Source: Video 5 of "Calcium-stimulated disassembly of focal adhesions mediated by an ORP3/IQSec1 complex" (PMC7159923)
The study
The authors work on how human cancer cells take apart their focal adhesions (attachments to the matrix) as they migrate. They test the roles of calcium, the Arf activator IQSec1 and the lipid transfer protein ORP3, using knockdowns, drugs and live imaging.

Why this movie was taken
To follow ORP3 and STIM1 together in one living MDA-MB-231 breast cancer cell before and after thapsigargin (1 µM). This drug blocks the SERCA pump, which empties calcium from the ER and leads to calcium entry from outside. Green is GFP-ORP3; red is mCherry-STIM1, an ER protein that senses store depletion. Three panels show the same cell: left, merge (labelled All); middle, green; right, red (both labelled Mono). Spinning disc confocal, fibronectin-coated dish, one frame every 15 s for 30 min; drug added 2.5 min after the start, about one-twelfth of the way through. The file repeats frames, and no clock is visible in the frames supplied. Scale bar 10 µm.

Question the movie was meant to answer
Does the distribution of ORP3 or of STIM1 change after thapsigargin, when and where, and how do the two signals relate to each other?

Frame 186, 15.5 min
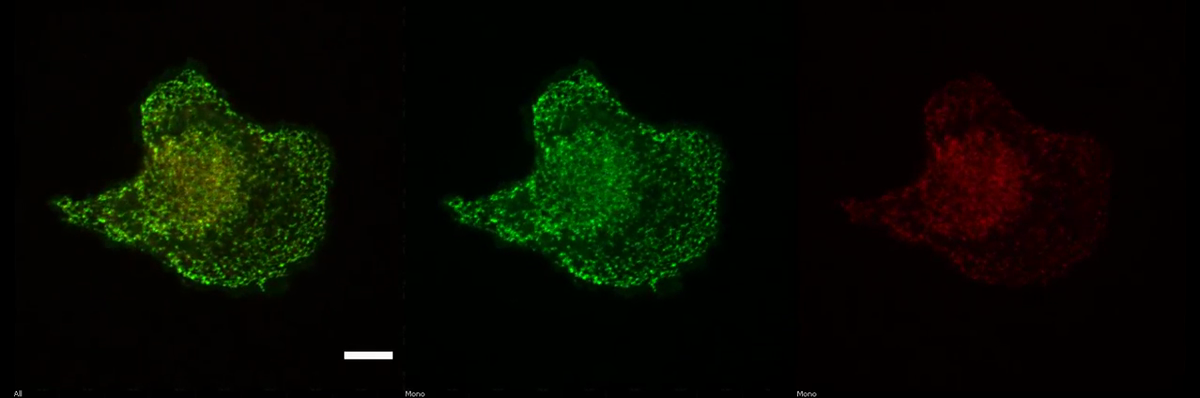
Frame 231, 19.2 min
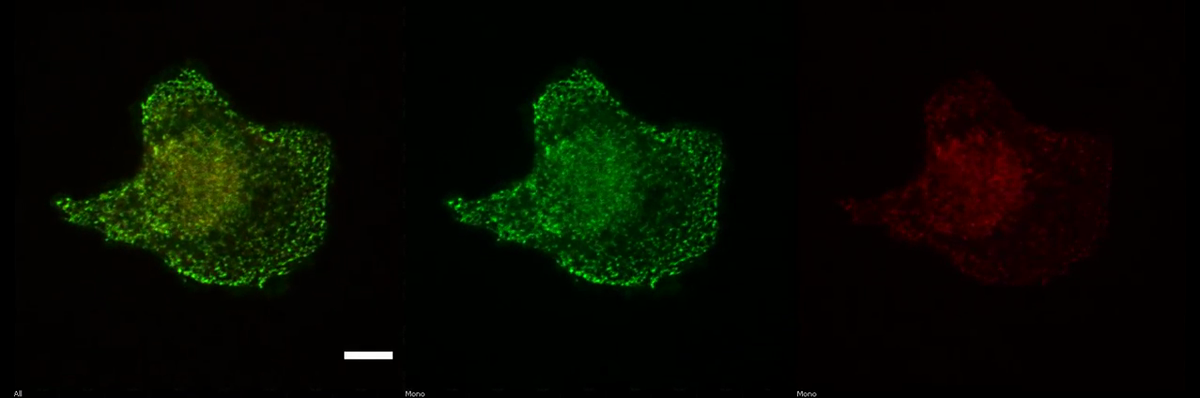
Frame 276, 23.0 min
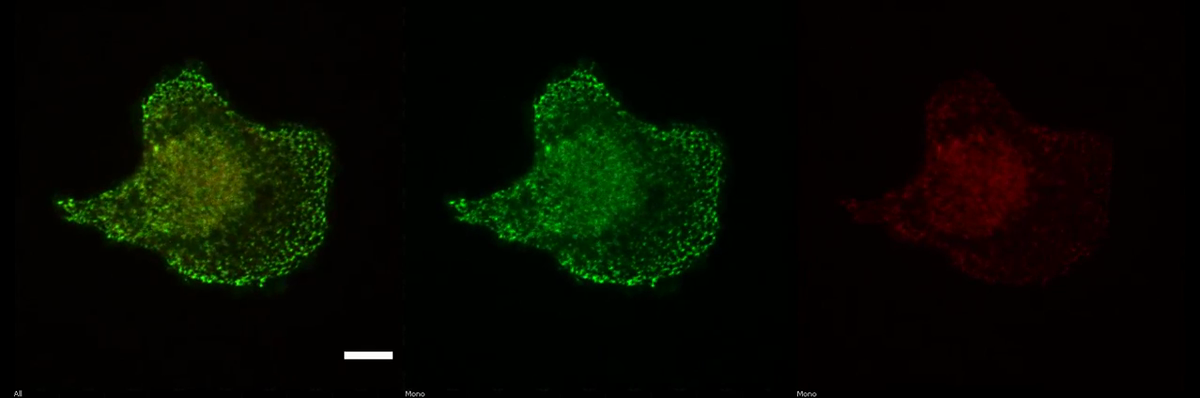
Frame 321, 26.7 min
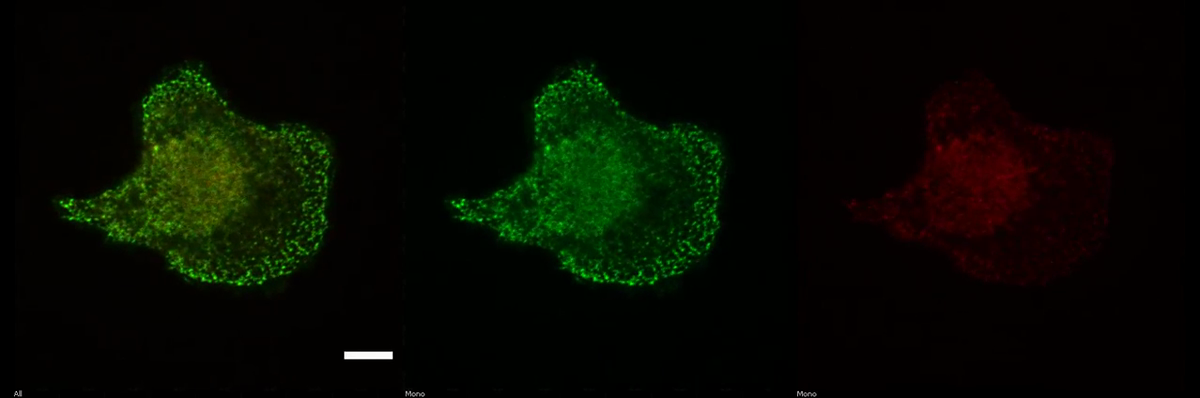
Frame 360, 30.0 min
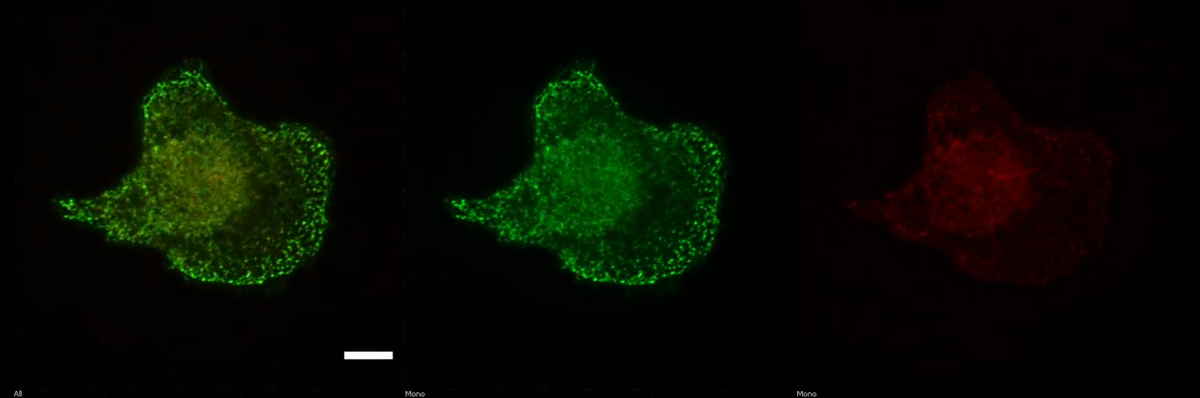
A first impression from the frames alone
ORP3 contacts become a peripheral zone while the inner lamella empties. Seen: ORP3 puncta cover the inner lamella at about 11-16 min but thin out there from about 17 min, while a band near the margins stays bright to 30 min. Because the inner lamella is thin and its neighbours at the edge stay sharp, focus alone is unlikely. Inference: phosphoinositides, PKC activity, R-Ras or calcium entry may persist at the edge, or contacts may be carried outward with ER. The mechanism that selects edge contacts is unexplained. The zone could bring lipid exchange close to peripheral adhesions, but no adhesion marker is present.

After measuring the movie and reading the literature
Lipid-transfer contacts fade centrally but last at edges
In one cell whose calcium stores were emptied, the lipid-transfer protein ORP3 first formed spots over the whole underside, but 15-25 minutes later the central spots had mostly dimmed near where they stood while many spots within about 5 µm of the edge, mainly along the broad right-hand side, stayed bright.

Limits first. The full pattern is seen in one cell of one movie; the second drug-treated ORP3 cell (Video 7) does not empty its interior; no sensor in these movies can test why the edge differs.

Thapsigargin drives ORP3 and STIM1 into contacts across the ventral surface. The reader noticed that ORP3 later clears from the inner lamella but remains near the margins. This is real. From 12 to 28 min, spots deeper than 9 µm in the right lamella fall from 24 to 8 per 100 µm2, while the outer 3 µm goes from 27 to 30, and retained contrast grades from 0.83-0.89 at the edge to 0.27 inside. Around the whole outline, inner contrast falls more than edge contrast in 9 of 10 sectors. But the edge keeps its own contrast in only 5 of 10, chiefly on the broad right side, and the process is not zoned. Inner emptying is the robust half; a persistent bright band is regional. Loss begins nearer 13-14 than 17 min.

Inner puncta dim where they are. Of brightness-matched follow-ups over 12 min, 35 of 58 inner dimmed below 0.7, against 6 of 37 at the edge. The follower favours brighter neighbours, so I do not use its edge brightening. Outward drift is real but allows about 2.5 µm against a 6.5 µm retreat. Defocus sufficient to halve contrast would double spot width; width stays at 0.59 µm. Diffuse STIM1 stays, so ER withdrawal is not supported. I put selective local loss at about 75%; an out-of-plane change remains possible without TIRF.

STIM1 clusters decay earlier than ORP3. Their edge persistence is inconsistent, 6 of 10 sectors, and residual STIM1 still correlates with ORP3 everywhere, so the two do not simply part. Edge calcium entry, PKC or PI(4,5)P2 as selector is inference from the paper's recruitment requirements.

In Video 7 matched puncta dim in 21 of 57 follow-ups deeper than 5 µm but 2 of 77 at the edge, which supports position-dependent retention. Untreated Video 4 develops no zone; Video 6's red texture gain leaves some bleed-through doubt.

The paper reports a transient decline in pooled regions for about 12 min and ORP3 at retracting edges, not decay by position. With contact gradients already known in migrating cells, this is a modest new case of a known kind.

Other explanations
1) Contacts carried outward with ER: slow outward drift is real but too small; main cause 8%. 2) Focus drift or inner membrane lifting: plain defocus fails the blur test; the finer-texture ratio does fall inside (0.87->0.75) and under the nucleus (0.81->0.70), as dimmer spots over haze, or some out-of-plane loss without blur in a confocal section, would give; 10%. 3) Bleaching: under 5% for ORP3, may contribute to the STIM1 fade. 4) ER withdrawal: not supported, though STIM1 is an imperfect ER marker. 5) PI4P persistence at the edge: unlikely; in Video 7 the PI4P probe leaves the edge while ORP3 spots stay, and recruitment is PI4P-independent in the paper. 6) Cell-specific geometry: edge retention in only 5 of 10 sectors, and no inner emptying in the second cell, leave this open. 7) Adhesion proximity: untestable here.

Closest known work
Nearest: PMC7159923 (source, opened): same proteins, drug and transient decay, plus ORP3 at retracting edges; left as new is only that the decay differs between centre and edge. PMC11236710 (passages opened): front-back gradient of ER-plasma membrane contacts in migrating cells, tied to ER curvature; the idea of uneven contacts is the same, but no centre-edge ORP3 loss in those passages. PMC10917420 (passages opened): contacts near central adhesions, almost never at peripheral ones; a different cell and marker, and it runs the other way. PMC5823543 (passages opened): GRAMD2a pre-marks PI(4,5)P2-enriched sites for STIM1, so contact subsets exist. PMC6408583 (abstract only): E-Syt1 and STIM1 form ring-shaped contacts; a different scale. Gulyás 2020 (ORP3 phosphorylation) is cited in PMC10917420 but was not found in the search, so a prior report there is not excluded. Searches: checks.

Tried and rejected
Outward transport, gross defocus, ER withdrawal and bleaching as main causes (see above). Edge-first recruitment in the main movie: half-rise 5.0-5.5 min with no order by ring. Loss of ORP3/STIM1 overlap at the edge: high-pass correlation falls from 0.84-0.89 to 0.61-0.66 in every lamella zone, shifted controls near 0, no edge-inner difference, so a full separation of ORP3 from STIM1 is not shown. My first claim of general edge brightening (x2.36, n=9) is withdrawn: the follower is biased and only 5 of 10 sectors keep edge contrast. PI4P as selector.

